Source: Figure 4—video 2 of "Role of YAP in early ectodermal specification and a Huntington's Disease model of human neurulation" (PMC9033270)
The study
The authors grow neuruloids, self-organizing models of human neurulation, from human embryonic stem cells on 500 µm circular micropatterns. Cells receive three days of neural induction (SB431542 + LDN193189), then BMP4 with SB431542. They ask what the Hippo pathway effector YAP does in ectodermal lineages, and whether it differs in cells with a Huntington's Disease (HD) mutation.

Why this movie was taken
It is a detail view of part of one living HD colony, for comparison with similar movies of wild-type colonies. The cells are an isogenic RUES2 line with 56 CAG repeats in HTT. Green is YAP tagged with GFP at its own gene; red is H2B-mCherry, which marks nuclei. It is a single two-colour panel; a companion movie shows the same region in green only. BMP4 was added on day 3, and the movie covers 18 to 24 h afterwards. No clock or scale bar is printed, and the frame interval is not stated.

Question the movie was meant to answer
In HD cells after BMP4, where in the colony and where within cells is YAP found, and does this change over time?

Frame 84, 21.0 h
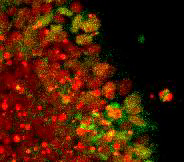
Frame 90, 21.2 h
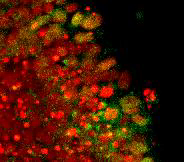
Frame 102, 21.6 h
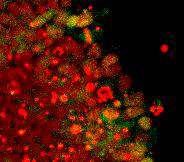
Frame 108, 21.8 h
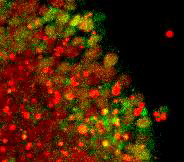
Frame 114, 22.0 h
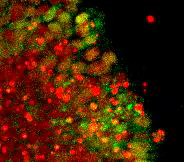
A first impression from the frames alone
The YAP-high band may form by filling in along the circumference from separate foci. Seen: YAP-positive cells are concentrated in a lower rim cluster at 18 h. An upper cluster becomes prominent by about 19.7-21 h, and the rim between them stays comparatively YAP-low at 21.0-21.6 h. That stretch turns positive at about 22.9-24.0 h, giving an almost continuous band. The notes tested for an inward front but not for spread along the edge. Inference: neighbour-to-neighbour relay, local tension differences or staggered BMP competence could make activation focal and then confluent. A uniform BMP edge response would not predict a lagging sector. The field-wide signal step at 21.8 h could exaggerate the filling-in.

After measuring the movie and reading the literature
Patchy YAP rim evens out, spread unproven
In one Huntington's-mutant stem-cell colony the protein YAP rises at different times along the edge, and a stretch lying between two bright patches catches up in the last hours, but one colony filmed every 30 minutes cannot tell whether the signal spread from neighbours, rose independently or came from cells moving or being replaced.

What cannot be decided comes first. Whether YAP activity spreads between edge cells needs many colonies, single-cell 3D tracking and perturbation. I had one colony per condition, filmed every 30 minutes, and I did not run the three-sector test in WT or TRULI.

After BMP4 the neuruloid margin, where non-neural ectoderm forms, raises YAP. In 1 of 1 HD colony the rise is uneven. The lower patch is bright from the first hours, the upper one brightens after about 12 h, and the middle is below both at about 16.5-22 h (0.60-0.68 of their mean), reaching 0.92 at 22.5-24 h. This is milder than the finding says: until 16 h the middle equals or exceeds the upper sector; in a deeper 40 px band the lag is 0.69-0.83; and H2B dips in the middle at 20.5-22 h. A field-wide jump at 19 h is real but cancels in ratios.

The clock is wrong. All 29 acquisitions match, in order, points 20-48 of the HD quadrant movie, and the WT quadrant prints a 30-min clock. The movie covers about 10-24 h, so the gap at frames 84-102 is at about 17-18 h.

The evidence on spread is mixed. For it: in HD, segments pass a fixed brightness nearer to already bright ones than chance (p=0.009), pooled increments depend on neighbours (0.26, interval 0.13-0.40), and WT has a late neighbour term (0.72, 0.07-1.04). Against it: the nearest-earlier test fails in 2 of 3 colonies (0.85, 0.97), the HD late term spans zero, TRULI is negative, and HD segments timed against their own rise show no significant order (p=0.11 and 0.058). Own-scale times do correlate between adjacent bins in WT and TRULI, where a nucleus can straddle bins. Pre-existing patches and measurement noise could give the positive terms; I did not simulate this.

Cell change is a further possibility, from one event. A YAP-low edge nucleus is followed by red debris and then a bright nucleus at 20.5-22 h, which fades from view at 22.5 h. Focus or movement explains that as well as replacement. Dying bodies are fewer in the gap (0-5) than in the lower patch (5-15), so competition is not supported.

The source paper reports edge upregulation and plots radial averages; the figures I opened show uneven rims but no angular timing. Fig. 1-supp 5 remained unopened. PMC4585749 already describes edge-first differentiation under BMP4. What is left as new is asynchronous angular timing in one colony and a corrected time axis. Mechanism is untested.

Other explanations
1. Circumferential spread/neighbour effect (about 20%, raised). For: HD absolute-threshold times correlate between bins (lags 1-3 r 0.75, 0.52, 0.31; p<=0.044) and WT likewise (0.66, 0.64, 0.59; p<0.001); HD bins switch on nearer to earlier ones than shuffled (1.69 against 2.15 bins, p=0.009). Pooled HD increments have a positive neighbour term, 0.26 with 95% interval 0.13 to 0.40 (N=230 non-independent bin-intervals). WT late increment 0.72, interval 0.07 to 1.04. Against: HD late increment 0.27, interval -0.49 to 0.97; TRULI -0.34, -1.08 to 0.35; TRULI absolute times unordered (p=0.20); nearest-earlier fails in 2 of 3 colonies and is p=0.058 in HD on own-scale times. Static patches, and noise in each bin's own value, would also give a positive neighbour term (inference, not simulated).
2. Focus, bulging or cells entering the plane (about 12%). The bright nucleus that fades at 22.5 h favours it for single cells; mostly level sector H2B opposes it as the whole cause.
3. Uniform edge response plus display step (about 8%). The step is real, but the ratio moves from 0.60 to 0.92. The shallower lag in a 40 px band goes some way toward this rival.
4. Competitive loss of YAP-low cells (about 5%). One suggestive event (n=1); compact red bodies number 0-5 per time point in the gap against 5-15 in the lower patch over 29 points, which goes against it.

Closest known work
PMC9033270 (source; opened): same experiment, edge YAP rise and uneven rims; left over here: the angular timing in one colony and the corrected clock.
PMC4585749 (nearest other paper; opened, passages): BMP4-treated hESC colonies differentiate edge-first, and tracked cells in the band originated at the edge. Differs: pluripotent colonies, not YAP; passages read do not address spread along the edge.
PMC8443275 (opened, passages): YAP-dependent loss of crowded wild-type hPSCs beside variants; two genotypes, not one clone.
PMC5769627 (abstract only): radial pSMAD1 gradient in micropatterns. PMC8767199, PMC12327801 (abstracts only): live YAP in mouse embryos. PMC8548211, PMC9499537 (abstracts only): ERK, not YAP, waves. Seven searches (27-29, 33-36).

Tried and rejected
Legend time axis: rejected. Display step as sole cause: rejected by ratios. My earlier statement that the pooled HD neighbour interval spans zero was a misreading of the table (rows are lower and upper limits); corrected to 0.13-0.40. My earlier 'patches set early' was wrong for the upper patch, and 'constant SD' holds in the main-movie strip only. Raised death in the gap: not found. First WT/TRULI run crashed and was rerun with trimmed limits. Rim SVD, 93% rank one, is uncentred and weak. Not run: three-sector test in WT/TRULI, noise simulation for the regression, nucleus-level tracking. All intensities come from compressed, display-scaled video.

